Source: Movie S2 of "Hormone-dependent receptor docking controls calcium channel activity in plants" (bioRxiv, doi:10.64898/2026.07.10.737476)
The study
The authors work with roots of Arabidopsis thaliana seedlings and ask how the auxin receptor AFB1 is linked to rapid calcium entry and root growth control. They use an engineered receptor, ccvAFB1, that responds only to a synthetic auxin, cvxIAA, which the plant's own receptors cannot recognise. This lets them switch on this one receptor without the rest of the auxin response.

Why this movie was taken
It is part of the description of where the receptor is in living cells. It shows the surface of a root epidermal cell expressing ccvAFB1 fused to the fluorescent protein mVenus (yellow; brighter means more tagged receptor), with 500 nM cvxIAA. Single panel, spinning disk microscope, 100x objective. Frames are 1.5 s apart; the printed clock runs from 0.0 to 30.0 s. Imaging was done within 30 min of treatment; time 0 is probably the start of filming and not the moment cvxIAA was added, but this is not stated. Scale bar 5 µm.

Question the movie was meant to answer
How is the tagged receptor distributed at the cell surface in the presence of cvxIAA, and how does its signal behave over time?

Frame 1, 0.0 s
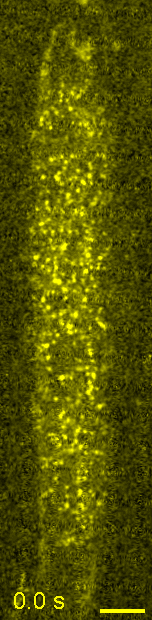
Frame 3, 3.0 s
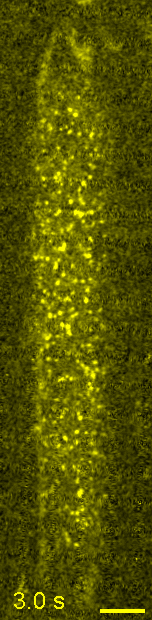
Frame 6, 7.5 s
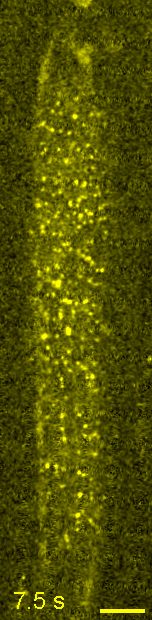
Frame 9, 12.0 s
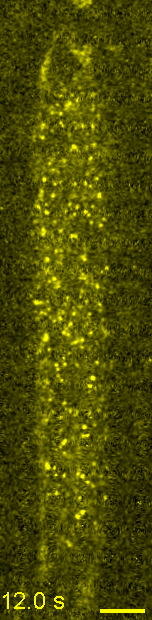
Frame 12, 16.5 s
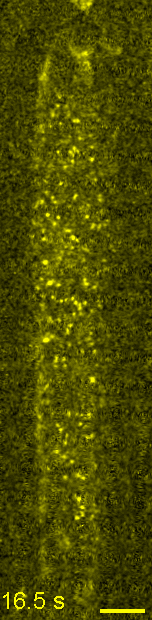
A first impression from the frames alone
One micrometre-scale ccvAFB1 hub stays occupied for most of the movie, fragmenting and re-forming several times. The notes treat this place as separate patches, trios and refills. Followed through every close-up, it appears to be one location. It is a large patch at 0.0 s, smaller at 3.0 s and large at 7.5-9.0 s. It is weak at 12.0 s, a trio at 13.5-15.0 s and a growing pair, then an elongated patch, at 18.0-21.0 s. It breaks up by 22.5 s, is faint at 25.5 s and is compact again at 27.0-30.0 s. Its centre shifts by well under 1 µm, roughly matching the cell's own slide. Inference: the lasting unit may be a cortical domain with several docking positions, and the single foci only its changing occupancy. The strong and weak phases alternate on a scale of about 10 s, too few cycles to call rhythmic. Chance overlap of dense foci, or small movement in depth, could imitate this.

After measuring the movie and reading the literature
A bright receptor spot persists; no proven hub
One patch of auxin receptor on a root cell's surface stays in the same place for the whole 30 s, but it brightens and dims without ever emptying and other spots last as long, so it is better read as an unusually bright, long-lived spot with neighbours coming and going than as a proven micrometre-sized docking domain.

What cannot be shown comes first. This movie has no membrane marker and no second colour, so neither the cause of the brightness changes nor the presence of CNGC14 at this patch can be tested. The main prediction, that chance placement cannot give such a persistent area, came out against the hub.

When cvxIAA activates ccvAFB1, the receptor gathers in small foci on the root cell surface. The first reader followed one patch and proposed a micrometre-scale hub that breaks up and re-forms.

The place is real. The foci slide about 0.9 µm with the cell; with that removed, the patch stays put for 30 s. Its brightness varies more than threefold, well above noise, and follows its surround poorly (correlation 0.16). But in 21 of 21 frames a focus is detectable there, and one focus is tracked from frame 3 to 20. The apparent fragmentation is this core dimming while a separate neighbour lights up.

Nor is it alone: another site is more persistent and others last nearly as long. Scattering the measured foci at random gave an area at least as occupied in 100 of 100 trials. Two results point the other way. The patch is brighter over a 1 µm disc than any of 24 rendered random movies, which used one focus size, and nearly always occupied areas are more numerous than random (102 against 62-65). The roughly 10 s alternation covers about three cycles at a hand-picked site.

A weaker idea survives at single-focus scale. In this movie, places quiet for 4.5 s after a bright focus are refilled in 26-29% of cases against 12-16% nearby. In the CNGC14 movie, 99 of 151 positions quiet for 5 s in three cells regained receptor, against 34-40% at places of similar CNGC14 signal. Against it: the excess in this movie is gone after 7.5 s (7 of 48), is within the random range after 3 s, one of three CNGC14-movie cells fails at 7.5 s, and the ARO2 movie is inconclusive. CNGC14 and ARO2 patterns persist longer than the receptor's, though noise and bleaching differ. A stable site with exchanging receptor fits, but slow flicker of foci that never leave is not excluded.

The paper says the foci dwell, plots persistent and sometimes interrupted streaks at CNGC14 and ARO2 positions, and shows that foci need CNGC14; dwell and return are not measured in what I read. Stabilised surface clusters are known in plants, including auxin-induced ones (PMC7410848). So: persistent spot confirmed, break-up mostly appearance, micrometre docking domain not shown; a new case of a known kind.

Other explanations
1. A fixed site the size of one focus, with receptor leaving and returning. About 25% for this patch; supported elsewhere. FOR, Movie S2: after a focus above 6 SD goes quiet for 3 frames, one returns within 0.33 µm in the next 6 s in 17 of 59 or 25 of 95 cases (26-29%) against 12-16% at quiet nearby places; 24 random-position movies gave means of 14-22%, maxima 24-28%. FOR, Movie S3: after 5 s quiet, 34 of 47, 38 of 64 and 27 of 40 cases in three cells (72, 59, 68%) against 25, 23-29% at all quiet places and 34-40% at places of similar CNGC14 level. AGAINST: after 2 quiet frames in S2 the excess (33%) is within the random range with gaps bridged (maximum 36%). After 5 quiet frames it is gone (7 of 48, 15% vs 13%), likewise after 6. In S3 cell C after 7.5 s it is absent (4 of 14, 29% vs 30% matched). S4 is not significant. Channel (green) events too few and not supportive in S3 (0 of 3). So slow flicker of dim, never-absent foci remains possible. The hub itself never became quiet.
2. A micrometre domain with several docking positions acting as a unit. About 5%. FOR: brighter and broader than most foci; several tracks within 0.5 µm. AGAINST: one dominant core, ordinary overlap under randomisation. Coordination between positions was not tested.
3. Movement in depth. About 5% as the main cause. Correlation of the patch with its surround 0.16, whole cell 0.27, nine other persistent sites 0.31; the cell dims mildly at 16.5-18 s. No membrane marker, so local tilt is untested.
4. Camera or compression pattern. Empty background correlates weakly between frames (0.24 at 1.5 s, 0.12 at 22.5 s), so small long-lag correlations are unsafe. It cannot make a spot this bright that moves with the cell.

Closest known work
Nearest: the source preprint 10.64898/2026.07.10.737476 (opened). Same: foci that dwell and coincide with CNGC14 or ARO2. Left as new: numbers for persistence, brightness changes and return to vacated sites, all from few cells.
PMC7410848 (opened, passages): auxin-induced nanoclustering and slowing of TMK1, flotillin1 and ROP6 in pavement cells. Same: auxin-stabilised surface clusters. Different: membrane proteins, not a soluble receptor docking; no repeat occupancy in the passages read.
PMC6601011 (opened, passages): PIN3, FLS2, BRI1, PIP2A clusters of 164-231 nm, dynamics set by the cell wall. Different: no ligand-driven docking.
PMC10414970 (opened, passages): AFB1 and CNGC14 act in root surface pH; CNGC14-GFP at the plasma membrane; no foci dynamics in the passages read.
PMC8774046, PMC12019552 (search abstracts only): scaffold-anchored and ROP6 nanodomains.
Nine searches showed no report of repeated AFB1 occupancy at one site; this covers open papers' titles and abstracts only.

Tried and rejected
Block-shuffled time blocks: beaten by the real movie in 300 of 300, but breaks any focus outliving the block, so it cannot separate a hub from a long-lived focus. First track randomisation let foci overlap, overstating the null; repeated with an exclusion distance. Rendered random movies matched focus brightness but not size. First return test included dim foci and flicker; repeated from foci above 6 SD. Rhythm: not shown. Drift from block averages had low correlations and was not used. S2, S3 and S4 correlations are not strictly comparable (fluorophore, noise, interval, pixel size). Return-test events are not independent, so P values are only a guide. Not possible here: membrane marker, mock or cngc14 movie, second colour at the hub.

